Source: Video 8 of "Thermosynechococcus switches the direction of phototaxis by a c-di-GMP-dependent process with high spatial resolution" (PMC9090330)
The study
The authors film live cells of this thermophilic bacterium on glass at 45°C while lighting them from the side with LEDs of different colours, and compare wild type with mutants lacking single candidate photoreceptor genes.

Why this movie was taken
It is one of a set in which wild type and photoreceptor mutants get the same light programme. Here the cells are ΔsesA, lacking the photoreceptor protein SesA (a cyanobacteriochrome). There is no fluorescent marker: cells appear dark on grey in near-infrared transmitted light (about 850 nm, 10× objective), used only for viewing. Side light comes from the right of the image, from time 0: green 0–4 min, green plus blue 4–8 min, green 8–12 min; the side light is presumably off before 0 and after 12 min. The printed clock (min:s) runs from -01:00 to 13:56, about 4 s per frame. Single panel, 750 × 563 µm, no scale bar.

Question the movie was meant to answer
How do cells without SesA move and arrange themselves as the colour of the side light changes?

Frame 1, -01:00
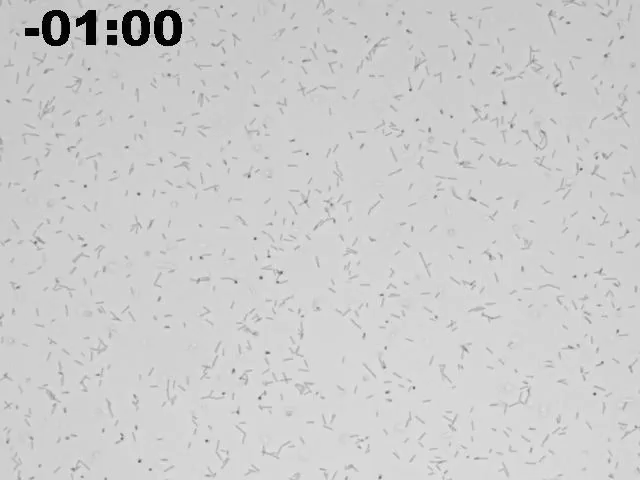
These are single rod-shaped cyanobacteria, attached to or resting on glass at the heat they grow best in. Cyanobacteria of this kind crawl by twitching: type IV pili, which in this rod sit at both poles, extend, grip the surface and retract, pulling the cell along. To steer, a cell must sense where light comes from and bias which pili are active. Colour matters too. In other work, SesA is a cyanobacteriochrome that makes the second messenger cyclic di-GMP more actively under blue light than under green, and cyclic di-GMP commonly shifts bacteria between moving and sticking together. Removing SesA therefore tests whether the cells still steer in green light, and whether they still alter their behaviour when blue is added.

Before the side light starts, the population shows no obvious directional order. Rods lie at many angles, mostly singly, with some end-to-end pairs, short chains and small loose clusters, and they occupy the whole field without piling up toward the lamp side or away from it. The compact dark spots are probably cells standing on one pole and seen end-on. The near-infrared viewing light should barely excite the photoreceptors. One frame cannot show whether the cells are already crawling, so this is a baseline for arrangement only.

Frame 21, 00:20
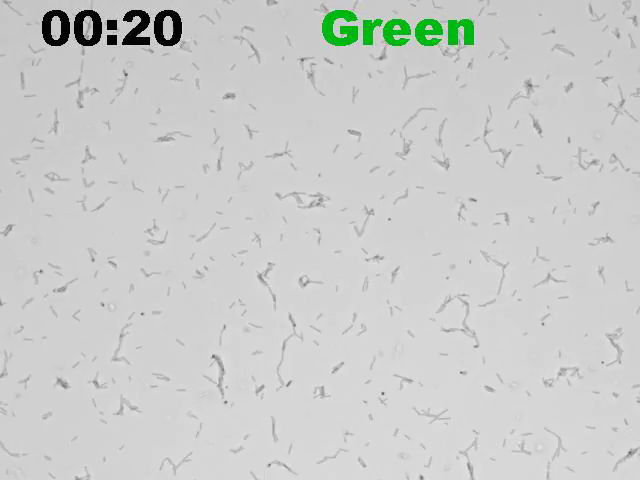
The ΔsesA cells were already crawling at full pace before the side light came on: single rods moved about 1 µm/s, with no common heading. Their pili therefore work without SesA and without side light.

Green then rearranges the population within seconds. About 40 dark, probably upright cells are present before it, about 6 at 8 s and almost none at 12 s, as if they had tipped down onto the glass. From 8 s on, rods link step by step into branched chains and small clumps: larger groups hold about 15% of the cell area before the light and nearly half by 20 s, while separate objects fall from about 670 to 360. Barer glass opens between them, and most of the fall is rods becoming linked. Several longer chains lie across the light axis.

The chains assemble from frame to frame without a jump, so this is a real response. Wild type in the same light programme also joins up, later and less strongly, so SesA is not needed for it. Faster crawling is not the cause, since rods that stay single now move a little less, about 0.8 µm/s. Probably pili grip neighbours more often, or upright cells coming down add contacts. There is no net movement toward or away from the lamp yet.

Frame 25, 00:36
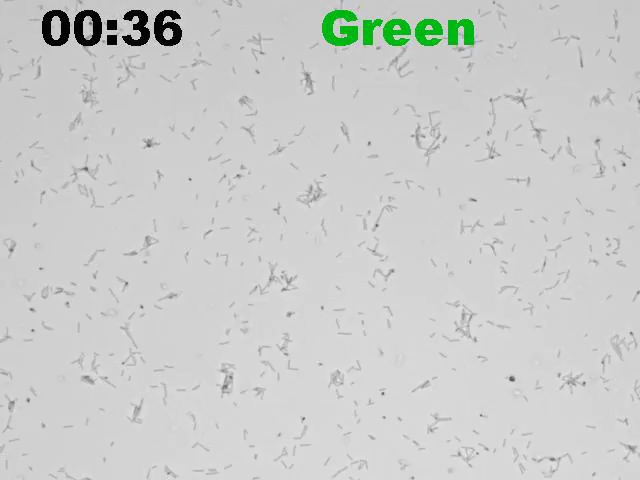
The ΔsesA cells are now pulling their chains apart. Over 16 s of unchanged green light, the long strands kink, shorten and break. Some of their rods come free as singles, while others gather into compact, star-shaped knots, as happens in the lower right of centre. Larger groups now hold about 39% of the cell area, down from 47%, so joining was a passing response to lights-on rather than something green sustains. Uncoordinated twitching would undo the chains: each rod's pili grip glass or a neighbour and retract in different directions, so weak joints part while crowded cells reel one another in. Most steps are only a cell length or so between frames, a pace that fits pilus-driven crawling. A few dark spots are back, so some cells are probably standing upright again.

A lampward drift also begins. Until about 28 s the population as a whole shows no net shift; after that it creeps toward the lamp at roughly 0.5 µm/s, mostly through its clumps. Freed rods still step equally toward and away from it. Steering therefore takes about half a minute to appear, as it also does in wild type, perhaps because tangled chains first have to come apart.

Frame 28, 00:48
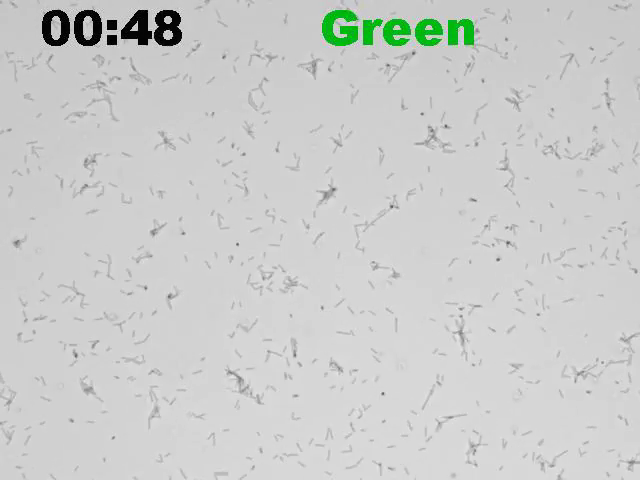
The ΔsesA clumps are now clearly creeping toward the lamp, which confirms the lampward drift that had just begun. Knots near the centre, in the lower left and in the upper left each advance step by step, about 15–20 µm in 12 s, while a few motionless cells keep their positions, so stage drift is unlikely. Such progress, at over 1 µm/s, fits type IV pili retracting more often on the lamp-facing side; the population as a whole shifts at about half that. If the bias holds, light-direction sensing and pilus control work without SesA. It is not yet uniform: other knots stay put or slip slightly back, and single rods step toward the lamp only slightly more often than away.

Rods keep trading neighbours as they move. One clump left of centre loosens into a scatter of rods, while the pair of branches upward of the centre straightens into a longer strand. Joining and parting thus go on together, although release has the upper hand: single rods rise from about 340 to 400.

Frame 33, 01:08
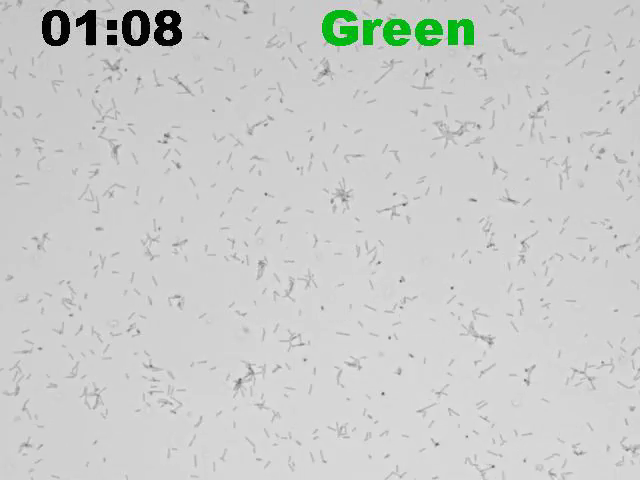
The ΔsesA clumps keep advancing toward the lamp, which strengthens the case for steering in green light without SesA. The knot near the centre, the one above and to its lamp side, and one at the upper edge each gain roughly 17 µm in 20 s, close to 1 µm/s, while a few motionless spots hold their places. Gradual progress like this suggests that many pilus retractions, slightly biased toward the lamp, add up across a clump. Single rods now share the bias: about 37% of their steps go lampward and 23% away, so steering is a property of individual cells and not only of groups. They still lie at every angle, so the bias is in their movement and not in how they point. The large knot in the lower half barely advances.

Clumps also keep exchanging members as they travel. The central knot opens into a star of radiating rods, the loose group left of centre splits into smaller ones, and the long strand beside the central knot shrinks into a small cluster near its lampward end. Overall, more rods are now separate, so cell–cell contacts appear short-lived, and green light does not lock these cells into stable aggregates.

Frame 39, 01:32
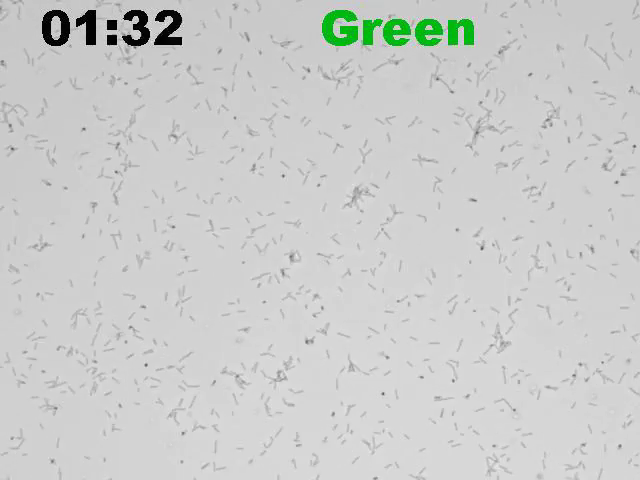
The ΔsesA clumps keep crawling toward the lamp, so the lampward bias in green has now lasted through several intervals. Over 24 s the central knot gains about 20 µm, the knot above and to its lamp side about 30 µm, and a compact cluster just left of centre about 35 µm. These steady gains amount to roughly 1–1.5 µm/s, while a few stuck cells stay exactly in place.

The large lower knot, which had barely advanced, stretches along the light axis and divides: one cluster remains near the old site and another forms about 50 µm lampward. Probably, rods on its lamp side pulled harder than the links to anchored neighbours could hold. Other groups also shed singles and pairs.

Single rods again step lampward more often than away, yet they lie at many angles. A rod's angle need not match its heading: in other work, this species also moves sideways to its long axis, by extending pili asymmetrically from both poles at once (PMC12288463).

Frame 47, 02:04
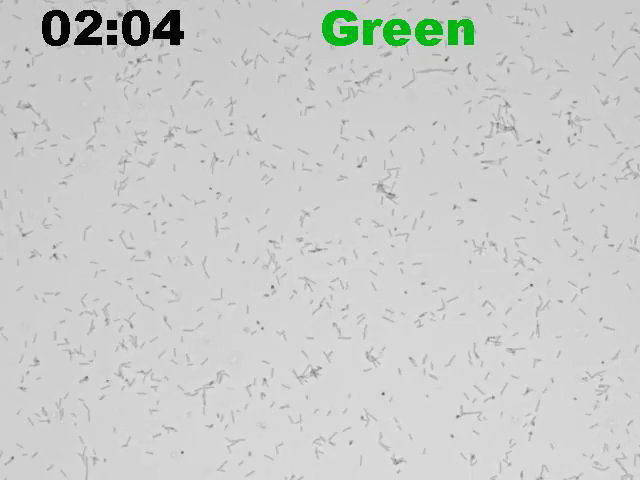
The ΔsesA clumps continue toward the lamp after two minutes of green, with no sign of the bias fading. Over 32 s the central knot, the knot above it on its lamp side, and the cluster in the lower half nearest the old large knot each gain about 25–35 µm, while two stuck cells hold their positions.

The central knot's roughly 1 µm/s average hides an uneven pace: it barely moves for the first 12 s, briefly extends an arm of linked rods on its lamp side, then advances at about 1.5 µm/s. Probably its rods were pulling against one another or against anchored neighbours until enough retractions aligned.

Clumps stay fluid. The compact cluster left of centre opens into a strand, then a loose star, and the knot low on the lamp side loosens almost in place. Cells still occupy the far side, as expected if newcomers enter from outside the field.

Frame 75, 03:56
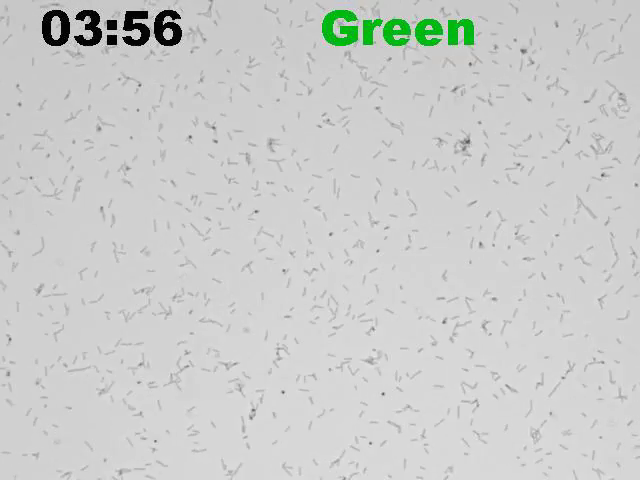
The ΔsesA cells keep moving toward the lamp to almost the end of the first green period, so positive phototaxis in green appears to need no SesA. Over 112 s the central knot gains about 90 µm and the knot on its lamp side about 110 µm, 0.8–1 µm/s, while a stuck cell in the lower half stays in place. They also veer across the light axis in opposite directions, as expected if each retraction is only weakly biased.

Progress is again uneven. The central knot gains little in the first 36 s, then moves at 1–1.5 µm/s for 40 s before slowing. This stop-and-go rhythm probably reflects members pulling against one another, rather than a change in light sensing.

The central knot compacts, spreads and compacts again, while its neighbour loosens into an open group. Most rods remain single or paired, and the field is neither emptying nor filling. This gives the reference state for adding blue.

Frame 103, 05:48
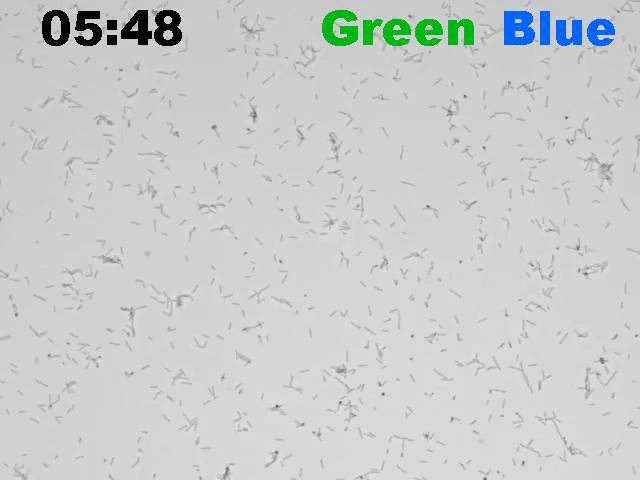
The ΔsesA cells go on crawling toward the lamp after blue is added, with no reversal or stall in its first 108 s. Wild type in the same programme has turned away from the lamp within about 50 s of blue, so this is the clearest effect of losing SesA. The dense knot in the upper lampward part of the field gains about 165 µm from 03:56 to 05:48, averaging 1.5 µm/s, while a stuck cell in the lower half stays in place. The population's lampward drift also rises, from about 0.6 to 1.0 µm/s, although single rods take steps no longer than before. Clumps weigh most in that drift, so part of the rise may simply be more clumps.

Pilus retraction therefore remains biased lampward. If blue normally acts through SesA to raise cyclic di-GMP and reverse steering, that signal is missing here, leaving the green-light programme running.

Clumping does increase modestly: larger groups hold about a quarter of the cell area by the end of this interval, against 14–15% late in green, and single rods fall from about 565 to 460. Many cells still remain single. In other work SesC also makes cyclic di-GMP under blue (PMC5871770), so some blue signal may persist. The dense knot itself stretches, sheds rods and regroups as it travels.

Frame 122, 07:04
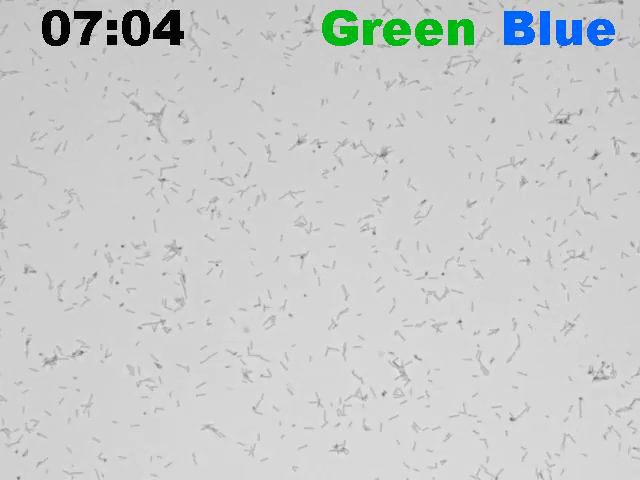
The ΔsesA cells keep crawling toward the lamp three minutes into green plus blue, so the lampward bias is not just a brief carry-over from green. The dense upper knot reaches the lamp-side edge by about 06:12 and then leaves the field. From 06:28 to 07:04, a knot in the lower middle gains about 20 µm, a cluster near the lower lamp-side edge about 30 µm, one left of centre about 35 µm and one high on the lamp side about 50 µm. The stuck cell in the lower half has not shifted.

Those rates, about 0.5–1.5 µm/s, overlap those of clumps under green alone, and the population drift eases slightly to just under 0.9 µm/s. Single rods still take steps of about 1 µm/s, so the earlier rise in drift was probably not faster crawling by each cell.

Clumps still form and shed rods, but they have stopped growing: larger groups hold a steady quarter of the cell area, while wild type at this stage is moving away from the lamp and still gathering into denser colonies. Without SesA, blue thus fails to redirect pilus activity and promotes only limited joining, consistent with a missing cyclic di-GMP signal, although that molecule is not measured here.

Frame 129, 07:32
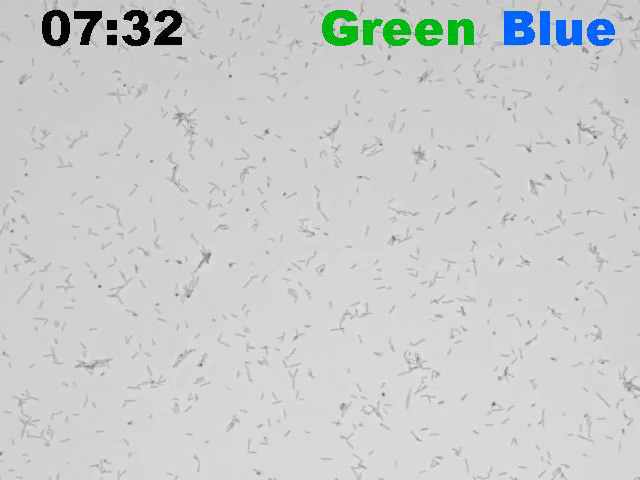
Near the end of green plus blue, the ΔsesA cells still crawl toward the lamp, with neither a reversal nor growing aggregation. Over 28 s a compact knot in the upper middle and one left of centre each gain about 40 µm, nearly 1.5 µm/s and without a pause. The cluster near the lower lamp-side edge gains about 30 µm and the lower-middle knot about 15 µm, while the stuck cell beside it stays put.

The knot left of centre shows how linked cells share the pulling. By 07:08 it has joined the strand below it, forming a chain across the light axis. Its knotted end then advances lampward while the far end shifts less than 10 µm, so the chain tilts and, by 07:32, draws into two clumps with a thin link. Probably the far end's pili grip the glass, or its cells pull less in concert, making it a drag that the leading rods overcome.

Elsewhere clumps loosen and reform, and most rods remain single or paired. The lasting lampward bias supports the view that blue cannot switch behaviour here without SesA.

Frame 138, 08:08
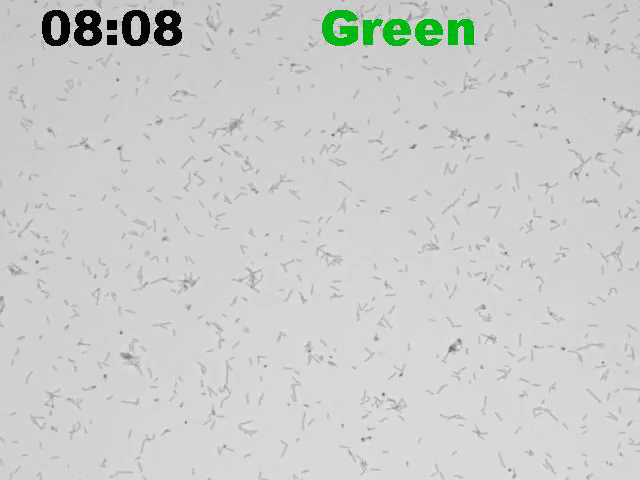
The ΔsesA cells keep moving toward the lamp as blue is switched off at 08:00, with no visible break in behaviour. In 36 s the knots in the upper left and left of centre each gain about 55 µm, and those in the upper middle, lower middle and lower left about 40–50 µm, or roughly 1.1–1.5 µm/s; the stuck cell stays in place. Only the last 8 s are green alone, so a slower response could still follow, but so far removing blue matters as little as adding it did. This fits blue input that is not reaching the pili without SesA.

Left of centre, the thin link between the two clumps breaks. The lampward one runs ahead and opens into a star, while the rear clump stays within about 5 µm of its site, which favours the idea that it was anchored to the glass. A dense knot appears at the edge far from the lamp, supporting the earlier guess that newcomers replenish the field.

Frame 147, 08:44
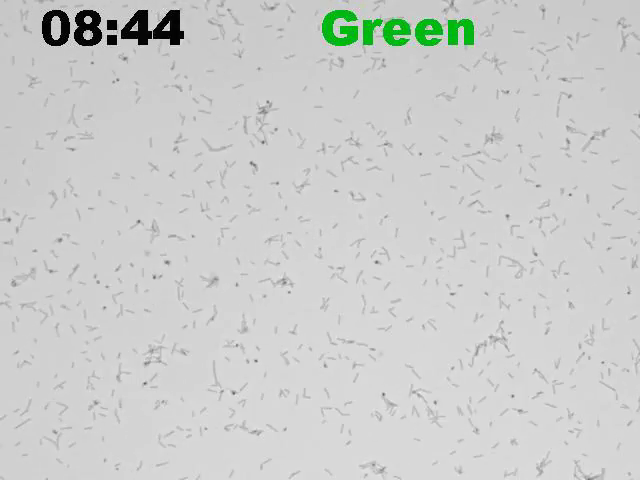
The ΔsesA cells keep crawling toward the lamp 44 s after blue went off, after one brief hesitation. From about 08:12 to 08:20 the population's lampward drift roughly halves, from about 0.85 to 0.4 µm/s, and single rods step about a quarter less, before both recover. This may be a passing reaction to the drop in light, although 12 s is late for one and it happens only once here. It does not change direction.

Over the full 36 s the lower-middle knot gains about 50 µm, the leading star left of centre and the upper-left knot about 40 µm, and the lower-left knot about 30 µm, or 0.8–1.4 µm/s, while stuck cells hold their places. These rates match those under green plus blue, so the lampward direction of pilus activity does not depend on blue here.

The rear clump left of centre, which had stayed put, now moves about 25 µm lampward once the strand behind it separates. This corrects the earlier picture of firm anchorage: its grip was temporary, and that trailing strand was probably part of the drag.

The lower-left and lower-middle knots both loosen, the second into a branched group, as unevenly pulling members spread apart. Since clumps also loosened under green plus blue, this need not reflect the colour change.

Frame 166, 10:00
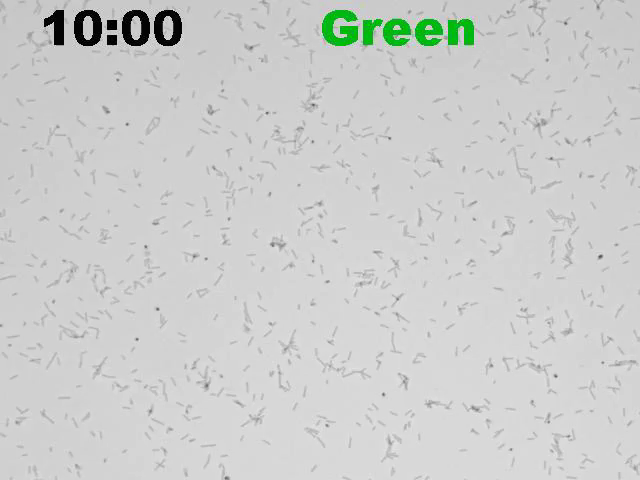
The ΔsesA cells keep crawling toward the lamp two minutes after blue went off, so its removal brings no delayed change of direction. In 76 s the leading star left of centre gains about 95 µm, the clump behind it about 80 µm, and the knots in the upper middle and upper lampward part of the field about 55 µm each, or 0.7–1.3 µm/s. The stuck cell in the lower half stays put. These rates overlap those in the first green period and with blue added. Clumping does ease: larger groups now hold about a fifth of the cell area, against a quarter under green plus blue, and single rods rise from about 460 to 520. Blue may therefore have favoured joining slightly even without SesA, while having no route to reverse steering.

Pace differs between clumps in the same light. The leading star advances almost evenly, loosening into nearly separate rods by 10:00. The rear clump covers about 45 µm in 40 s, stalls for 24 s, then jumps about 25 µm in 12 s as it compacts. Such unsynchronised stalls probably reflect local grip and internal tug-of-war rather than a shared light signal.

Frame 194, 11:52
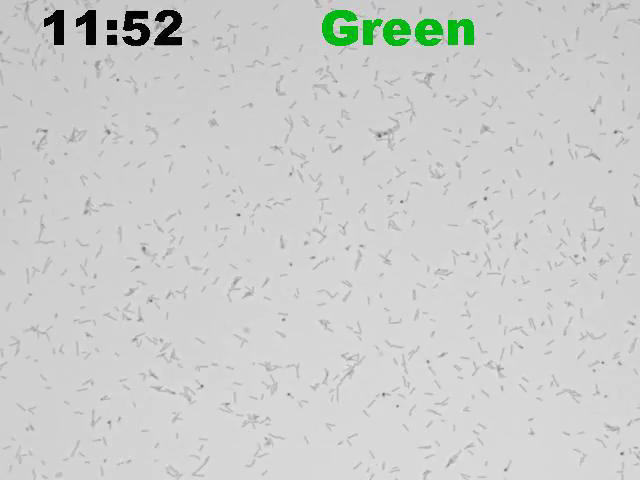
The ΔsesA cells keep crawling toward the lamp almost to the end of the second green period, and the rates again show no mark of the earlier blue. The knot in the upper lampward part of the field gains about 105 µm between 10:00 and 10:56, nearly 1.9 µm/s, then passes out of view at the lamp-side edge. It speeds up from about 1.2 to over 2 µm/s after drawing into a compact mass; probably its rods then pull more in concert. That matches the fastest knot seen under green plus blue, so high speed needs no blue. The stuck cell in the lower half has not moved.

Joining remains temporary. The chains near the lamp side advance slightly and scatter into short pieces, whereas rods above the centre gather into a dense arc by 11:52. Knots are also present near the far edge, and the field shows no clear net loss of cells, consistent with continued replenishment. Most rods remain single or paired, so green holds the bias without building stable aggregates.

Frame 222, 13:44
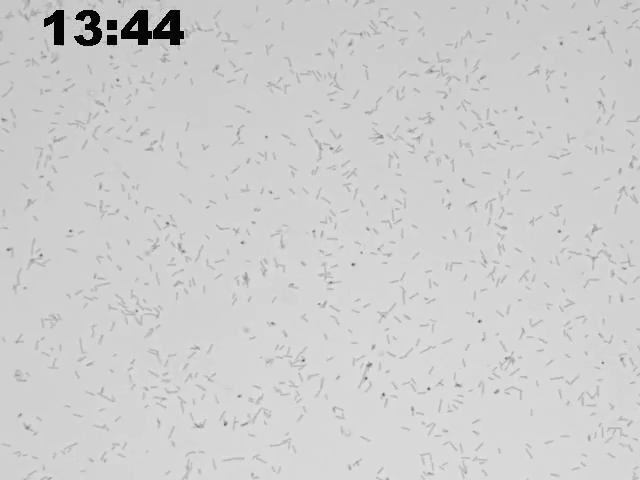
The ΔsesA cells lose their lampward bias and nearly stop crawling when the side light goes off at 12:00. The population's drift falls from about 0.9 µm/s to almost zero within about 12 s. Over the same seconds single rods slow from about 1 µm/s to 0.3 µm/s, and by 12:30 most cells hardly move between frames. Crawling then returns gradually, without a common heading, to about 0.6 µm/s by 13:44. From 12:12 to 13:44, the elongated clump in the lower middle and the groups above and behind it shift by no more than about 10–15 µm.

Steering therefore needs light continuously, and the sudden loss of light also cuts pilus activity itself for a time. Pilus motors run on ATP (PMC12288463), so a sudden stop of photosynthesis probably lowers the energy supply until respiration makes up for it. Darkness alone does not prevent movement, since rods crawled at full pace before the side light. Wild type slows and recovers in the same way, so SesA is not involved.

As crawling resumes without a heading, rods spread: separate objects rise from about 640 to 790, and larger groups shrink from about 15% to under 10% of the cell area. Dark, probably upright cells drop to about five at 12:20–12:45, then return to about 15. Since they also became scarce at lights-on, any abrupt light change might tip cells down.

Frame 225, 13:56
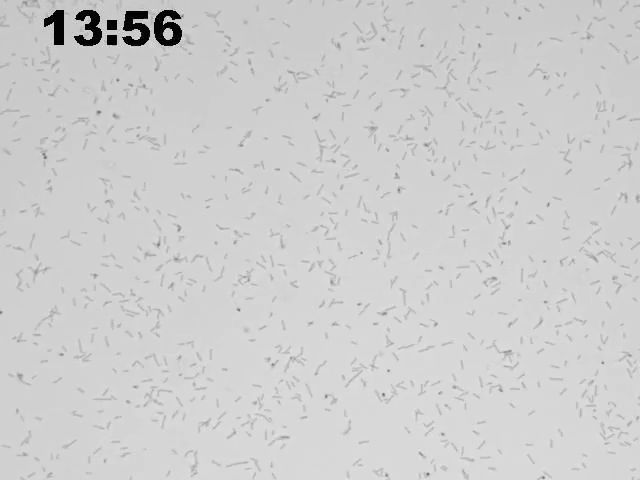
The ΔsesA cells go on crawling in the dark without a shared heading, at about 0.65 µm/s, roughly two thirds of their pace in side light, so pilus activity is still recovering. Individual rods seem to stand up and lie down within seconds. Near the edge away from the lamp, about four dark, probably upright cells appear in a row by 13:52, and only two clearly remain 4 s later. In the lower middle, a cluster of dark cells gives way to rods lying flat. Such quick flips suggest that one pole's pili grip while the other end swings free; their total number stays near 15–20, so standing is a matter of turnover between short visits.

No lampward drift returns. The star-shaped group near the far edge shifts about 10 µm, mostly across the light axis, while a bent pair nearby stays fixed.

Over the whole movie, cells without SesA steered toward green light, kept that direction when blue was added or removed, and lost it in darkness. Wild type under the same lights reverses in blue and gathers into dense colonies, whereas these cells show only a slight, reversible rise in clumping. SesA is thus needed for the blue-driven reversal; that it acts through cyclic di-GMP is not shown by this movie.

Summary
ΔsesA rods crawl at 45°C, most likely by extending and retracting type IV pili at their poles; steering requires the light's direction to bias those retractions. Before side light (from -01:00), rods crawled at about 1 µm/s with no common heading. Green came on at 0; upright cells became scarce within about 8 s, and by 20 s nearly half the cell area was in chains and clumps, which came apart again by about 2 min. Lampward drift began at about 28 s, was plain by 00:48 and persisted to 04:00 at roughly 0.6 µm/s for the population and 1 µm/s for clumps, while stuck cells stayed in place. Adding blue (04:00–08:00) caused no reversal or stall, only a modest rise in clumping (from about 15% to 25% of the cell area). Removing blue left the direction unchanged after an 8 s hesitation, and clumping eased back. After lights-off at 12:00, lampward bias vanished within about 12 s and crawling itself fell to about 0.3 µm/s, then recovered to about 0.65 µm/s by 13:56 without a heading, while clumps loosened into a scatter. The sensing and pilus machinery for green phototaxis therefore works without SesA, and steering needs continuing light.

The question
Cells without SesA move toward the lamp in green, green plus blue, and green again, forming only short-lived chains and knots among many single rods. Single rods share the bias, stepping lampward in about 40% of 4 s steps and away in about 25%, but they do not align with the light. The movie answers this clearly for direction: compare 00:48–03:56 with 05:48–07:32 and 08:08–11:52, with the pre-light minute as the undirected control at full speed. Wild type under the same programme reverses within about 50 s of blue and gathers into dense colonies, so SesA is needed for that switch. A mutant complemented with sesA would secure this. The movie does not show that SesA acts through cyclic di-GMP, and small changes in drift speed are hard to assign to blue because clumps vary widely.

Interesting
1. Lights-on makes cells join into chains within 20 s and tips upright cells down, then the chains dissolve while green continues. Wild type does the same, and does it again at a second lights-on in a separate on–off movie, so the response is real, repeatable and independent of SesA. Fairly sure of the event, unsure of its cause: pili may briefly grip neighbours more. Test: repeat in mutants lacking pili or the green-light receptor, with labelled pili.

2. Clumps stall and surge out of step, and one sped up after compacting (10:00–10:56). Members may pull against one another until their retractions align. Moderately sure of the rhythm, unsure of its cause. Test: image labelled pili, and relate clump size and compactness to speed.

3. Lights-off nearly stops crawling by 12:30, and it recovers over more than a minute, although cells crawled freely before the side light. Wild type does this too. A sudden loss of photosynthetic ATP, later replaced by respiration, is a likely but unmeasured cause; upright cells also become scarce at this moment. Sure of the slowing, unsure of the cause. Test: measure ATP through light steps, or block photosynthetic electron transport or respiration.

